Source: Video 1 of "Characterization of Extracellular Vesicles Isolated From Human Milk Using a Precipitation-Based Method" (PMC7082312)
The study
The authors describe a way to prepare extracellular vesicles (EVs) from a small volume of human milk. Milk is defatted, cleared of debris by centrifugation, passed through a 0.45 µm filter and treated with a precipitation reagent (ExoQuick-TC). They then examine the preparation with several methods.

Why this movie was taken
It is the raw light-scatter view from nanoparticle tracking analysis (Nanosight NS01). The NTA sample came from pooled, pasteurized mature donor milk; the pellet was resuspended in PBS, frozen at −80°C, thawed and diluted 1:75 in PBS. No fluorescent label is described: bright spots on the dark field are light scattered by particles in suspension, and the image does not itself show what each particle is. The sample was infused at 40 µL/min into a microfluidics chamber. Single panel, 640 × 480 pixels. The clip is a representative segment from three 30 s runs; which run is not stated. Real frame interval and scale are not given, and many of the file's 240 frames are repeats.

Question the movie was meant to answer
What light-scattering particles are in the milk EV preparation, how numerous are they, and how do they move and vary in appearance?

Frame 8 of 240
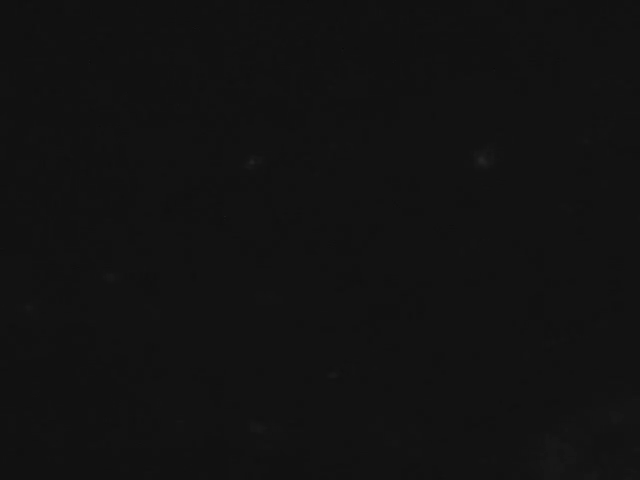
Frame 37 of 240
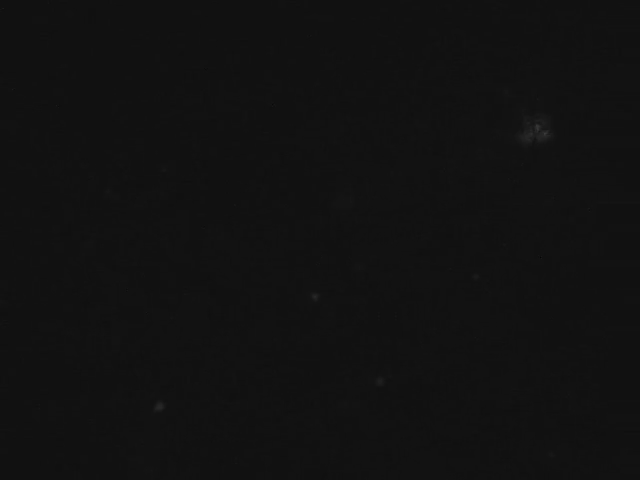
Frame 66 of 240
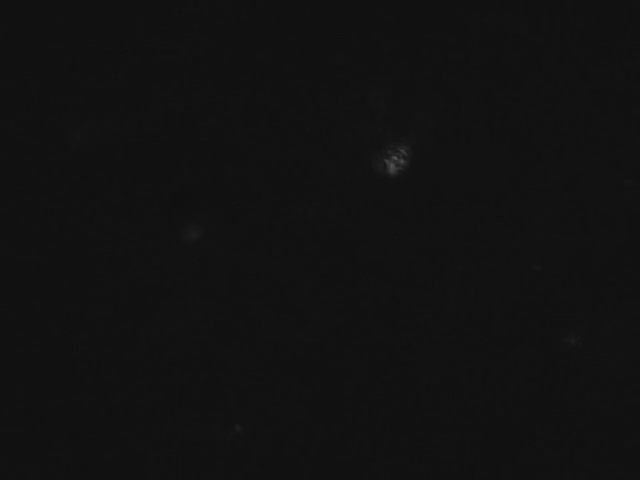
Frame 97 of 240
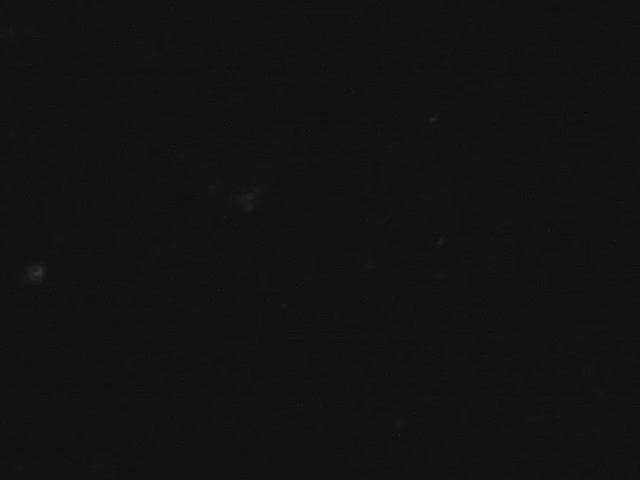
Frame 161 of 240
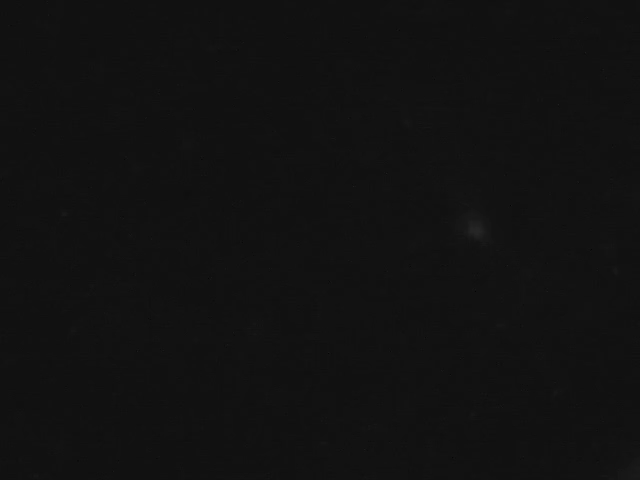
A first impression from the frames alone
Ringed or broadly speckled scatterers form a slow class; compact spots and the three-lobed corner clump do not. Seen: rough positions from the contact sheets put the speckled scatterer, the ringed particle ahead of it and the fringed scatterer at about 0.7-0.85 of the speed of compact spots (about 3.3-3.6 thumbnail pixels per frame). The early ringed spot also seems slow, though on few points. The notes stress slowness only for the speckled and fringed objects. The ringed particle keeps an almost constant separation from the speckled scatterer over 61-100. The corner clump, which has several lobes and is probably an aggregate, moves at the common speed, so being an aggregate does not by itself predict lag. Established: flow speed varies with depth in a chamber, and stable rings indicate defocus. Inference: rings and slowness may be two signs of one depth, off the focal plane and nearer a wall, so some apparent giants may be ordinary bright particles seen out of focus. If so, subtracting one common drift would turn shear into false Brownian displacement along the flow and bias NTA sizes.

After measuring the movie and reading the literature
Most ringed particles drift slower than sharp spots
In one light-scatter movie of human-milk vesicles, six of six ringed or speckled objects drift 10–25% slower than the typical sharp spot (four of them clearly so), while one broad unringed haze drifts about 27% faster; flow that varies with depth would explain this, but depth was not measured.

The first reader proposed that ringed or speckled scatterers in this milk-vesicle movie form a slow class, and that rings and slowness share one cause: depth.

The decisive tests (beads at stepped focus, flow off, a depth scale) cannot be done on this file. Two weaker tests went against a graded link: ring radius does not order speed, and width does not track speed within any of six long tracks.

The movie has no exact repeats and a steady leftward flow. Twenty-six compact spots drift at a median 5.56 px/frame. All six ringed or speckled objects are slower, at 4.19 to 5.00. Compared with compact spots in the same frames, four of six are clearly slower: speckled (14 of 15 comparisons), fringed (7 of 7), low ring (4 of 4), top-edge ring (5 of 5). The ringed particle ahead (7 of 10) and the left-edge ring (1 of 2) are not. Adjusted for height and time, the contrast is 0.70 px/frame (p=0.0013) and survives leaving out any one object, but the two objects separated or added here reach only p=0.055. Simulated objects return their speeds with small median error, though single rings can err by about 0.6. The corner clump does not lag.

Breadth alone does not predict slowness: the one large unringed cloud moves at 7.04, faster than every compact spot.

I infer shear across depth (about 60%). Five of six ringed objects and the cloud move in the compact spots' direction; the edge-cut top ring does not. Compact speeds vary by 0.45 where diffusion predicts 0.26-0.38, a weak sign of shear. Which side of focus each object occupies is untested, and the haze side rests on one object. Large particles settled near a wall remain the main rival.

Whether the giants are ordinary particles out of focus is open. I first argued against it from changing patterns, but the fringed pattern persists (0.75) and the speckled one changes no more than a compact spot (0.39 each).

Subtracting one drift adds up to 30% to compact displacement along the flow at five frames and about fourfold for the fringed object. These are upper estimates, and effects on the published sizes are untested.

The paper does not report this. Depth from defocus rings in flow is established (also 26). What remains is an uncalibrated example in NTA footage: a caution about optics, not new biology.

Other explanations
1) Truly large aggregates, settled near a wall and slowed there (about 22%). Seen for: the fringed object is bright and large. Against: the multi-lobed corner clump does not lag, and the broad cloud is fastest; a freely carried particle does not lag by size alone (established). It shares the near-wall part of the main reading, and this movie cannot separate size from defocus.
2) Flow differing across the field or over time, or chance in so few objects (about 10%). For: compact speed varies with height and time; 2 of 6 ringed objects are not clearly slower than near neighbours; the held-out pair gives p=0.055. Against: adjusted contrast p=0.0013, and leave-one-out p ≤0.005.
3) A force on large scatterers only, such as laser push or settling (about 5%). For: the top-edge ring has vy/vx 0.08, though edge-cut. Against: five of six keep the common direction.
4) Tracking or codec artefact (about 3%). For: single simulated rings err by up to about 0.6 px/frame. Against: median errors are ≤0.21, and the slow and fast slopes are visible in the kymographs.

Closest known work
Nearest: PMC4557086 (opened). Same: out-of-focus rings give the depth of tracers carried in a microfluidic tube. Differs: calibrated fluorescent tracers; not NTA, not vesicles.
PMC9246883 (opened). Same: defocus patterns give depth and recover a parabolic velocity profile. Differs: brightfield, 3 µm beads, reference library.
PMC9059655 (opened). Same: tracked nanoparticle speeds are compared with a through-thickness flow profile. Differs: lubricant contact, no defocus cue.
PMC7699299 (opened). NTA of beads: depth of field and size underestimation; no shear in the passages returned.
Left as new: only an uncalibrated example in one NTA milk movie of ringed objects lagging and one haze leading. Nine searches found no NTA paper linking ringed appearance to drift speed. A paper on flow speed altering NanoSight size and concentration is recalled from memory only and was not found in a check.

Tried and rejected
Graded ring radius against speed: failed. Width against speed within single tracks: no relation in 6 of 6. Changing patterns as proof of irregular aggregates: withdrawn. Extra speed scatter among compact spots as strong proof of shear: weakened (0.45 observed against 0.26-0.38 expected). Ranking particle size by diffusion: too noisy, one value negative. Coarse velocity stacking: too scattered. Five tracks (#16, #23, #28, #36, #38 of) were left out of the statistics after their residuals and positions were seen, for switches, edge contamination or doubt; this was a post hoc choice. Speckled-track speed in its first frames (-3.69, f14-25) is an edge-entry effect and was not used.

